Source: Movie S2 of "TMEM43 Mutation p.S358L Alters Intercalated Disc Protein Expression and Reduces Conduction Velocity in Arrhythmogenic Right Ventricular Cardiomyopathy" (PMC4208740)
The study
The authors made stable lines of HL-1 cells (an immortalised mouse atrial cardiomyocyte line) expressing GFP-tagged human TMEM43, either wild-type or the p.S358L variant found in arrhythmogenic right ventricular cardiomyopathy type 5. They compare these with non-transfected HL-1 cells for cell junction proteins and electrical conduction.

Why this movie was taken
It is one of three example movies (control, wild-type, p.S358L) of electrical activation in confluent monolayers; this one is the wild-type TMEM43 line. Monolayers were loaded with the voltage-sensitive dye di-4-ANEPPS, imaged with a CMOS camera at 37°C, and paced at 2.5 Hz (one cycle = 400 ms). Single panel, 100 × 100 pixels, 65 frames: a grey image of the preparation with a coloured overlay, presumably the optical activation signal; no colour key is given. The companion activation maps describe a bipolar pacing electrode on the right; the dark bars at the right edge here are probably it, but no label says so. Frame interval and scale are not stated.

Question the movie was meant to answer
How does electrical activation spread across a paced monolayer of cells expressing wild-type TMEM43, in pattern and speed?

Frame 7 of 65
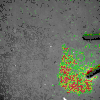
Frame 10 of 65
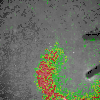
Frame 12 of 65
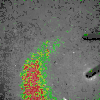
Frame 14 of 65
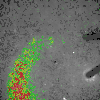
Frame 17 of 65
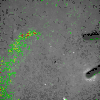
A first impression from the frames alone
Two regions each respond to every second beat, in opposite phase, while the main path follows every beat. Seen: the strip beside the upper electrode lights strongly on beats 2 and 4 (frames 22-24, 54-55) and gives only faint scatter on beats 1 and 3 (frames 6-7, 37-39). The upper limb persists and climbs on beats 1 and 3 (frames 13-22, 46-54) and fails on beats 2 and 4 (frames 30-33, 62-65). Frame 1 shows the beat before the recording with no limb, like frames 33 and 65, so the limb pattern covers five beats. The main front has almost the same outer position in frames 7, 23, 39 and 55, so sub-frame sampling differences cannot create the contrast. Known: tissue paced near its refractory limit can show 2:1 responses, and discordant alternation is a substrate for conduction block. Inference: 2.5 Hz is near the local limit of these two regions, although the main path recovers within each cycle. The background does not mention this behaviour in the wild-type line.

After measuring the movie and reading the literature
Two patches skip alternate beats, opposite ones
In one sheet of mouse heart-derived cells paced at a steady rate, the main electrical wave followed all four recorded beats, while a patch by the electrode lit up strongly only on beats 2 and 4 and a patch along the wave's far edge only on beats 1 and 3.

What could not be tested comes first: there are no raw voltage traces, other rates, other dishes or stimulus record, and the two companion movies cannot show the pattern (S1 has one beat, S3 two cycles). This is four complete beats in one sheet, seen through a thresholded overlay.

A paced sheet of atrial-type HL-1 cells should fire everywhere for each stimulus. Most of this one does: the main path reaches 85-90% coverage on 4 of 4 beats, and the front returns to the same position within 0-3 pixels. Two areas do not. A strip by the upper electrode covers 4, 69, 6 and 67% on beats 1 to 4; the middle of the wave's upper limb covers 34, 1, 35 and 0%. Small blocks alternate in 8 of 9 cases in the strip, 29 of 32 in the limb and 0 of 30 in the main path, and the contrast persists at each overlay level. Copied frames and sampling shifts are excluded. The first reader's observation stands.

The interpretation stands only in part. For the limb, local 2:1 failure is the likely biology: it conducts at 3.3 pixels per frame against 7.8 in the core, beside a band with scarcely any signal, and on even beats the wave stops at a diagonal edge. Slow recovery is inferred. The strip is different. On even beats it starts within a frame of tissue at the lower pole, where spread from that pole would take about five frames. It is captured directly on 2 of 4 stimuli, perhaps because voltage was set at threshold, although an alternating stimulus is not excluded. It also keeps a pale odd-beat response of 27-32%, so it is not fully silent.

The two zones might be linked, as early arrival along the upper border could make the limb fail. Against this, arrival is earlier on beats 2 and 4 than on beat 3 but not earlier on beat 2 than on beat 1, and limb-entrance times are equal. The opposite phase may be chance.

The paper states that 2.5 Hz ensured 1:1 capture and that wild-type spread resembles control. Figure S4B, a single cycle, contains the strip, the unactivated band and an arc that fits the previous limb, without comment. The nearest known result is Gaskell alternans, a 2:1 subregion in 1:1 tissue; out-of-phase alternans at 400 ms is known in monolayers. New here is only the pair of opposed zones in an HL-1 sheet. The practical point, for this sheet: a captured main path did not mean the whole field was captured 1:1.

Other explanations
1. Display threshold turning amplitude or upstroke alternans (2:2) into on/off (0.15 limb, 0.3 strip). For: overlay only, unknown filter, low-amplitude zones, pale odd-beat strip signal. Against: limb near background at every level on even beats. 2. Stimulator polarity or output alternating each pulse (0.15 for strip). For: simultaneous onset beside the upper electrode on even beats. Against: main-path timing equal on all beats; no alternation of pulses described. 3. Early arrival on even beats causes limb failure, linking the two zones (0.2). For: upper-border onset earlier on beat 2 than 3 (-0.46 frame) and 4 than 3 (-0.84), stable across three thresholds. Against: no difference beat 2 v 1 (0.0), yet the limb fails on beat 2 just the same; far-limb entrance times equal. 4. Sampling, looped or duplicated frames (<0.02). 5. Independent pacemaker at upper left (<0.05): limb is one connected component with the odd-beat wave. 6. Collision with the strip wave (<0.05): the zone between is not activated on even beats.

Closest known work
Nearest: PMC3630331 (opened, passages), canine ventricle: describes Gaskell alternans, a 2:1 subregion in an otherwise 1:1 domain, citing earlier examples, and discordant alternans. Same: 2:1 territory beside 1:1 tissue. Differs: whole tissue; no two 2:1 zones on opposite beats in the passages read. PMC11458432 (opened, passages), cultured cardiac monolayers: discordant calcium alternans at T=400 ms at 37C on glass; local conduction block below 300 ms at room temperature on hydrogel. Same: monolayer, cycle length, out-of-phase regions. Differs: duration alternans (2:2), primary cells. PMC3938655 (opened, passages), HL-1 clones: conduction slows above 4 Hz, block under carbenoxolone; no 2:1 zones found. PMC7417656 (opened, passages), HL-1 monolayers in fibrillation; only cites stretch-related alternans. PMC9455580 (opened, passages), TMEM43 zebrafish: no significant arrhythmia. What is left as new: two separate 2:1 zones on opposite beats in an HL-1 sheet described as captured 1:1, one of them a capture failure at the electrode.

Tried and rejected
Looped or copied frames; beat-to-beat sampling shift; hidden limb response at the palest level (4-7% on even beats, near background); propagation block as cause of the missing strip (onset is simultaneous); long-short arrival as cause of the opposite phase (centroid timing in a check suggested it but is biased by truncation; onset timing supports it in 2 of 3 pairs and not in beat 2 v 1). Same pattern in S1 and S3: not testable. S3 recurs at 32-33 frames, which may be 400 or 800 ms as the frame interval is not stated; no claim is made. My first version said front positions agree to 1-2 px; the measured spread reaches 3 px once (29, 27, 28, 26).

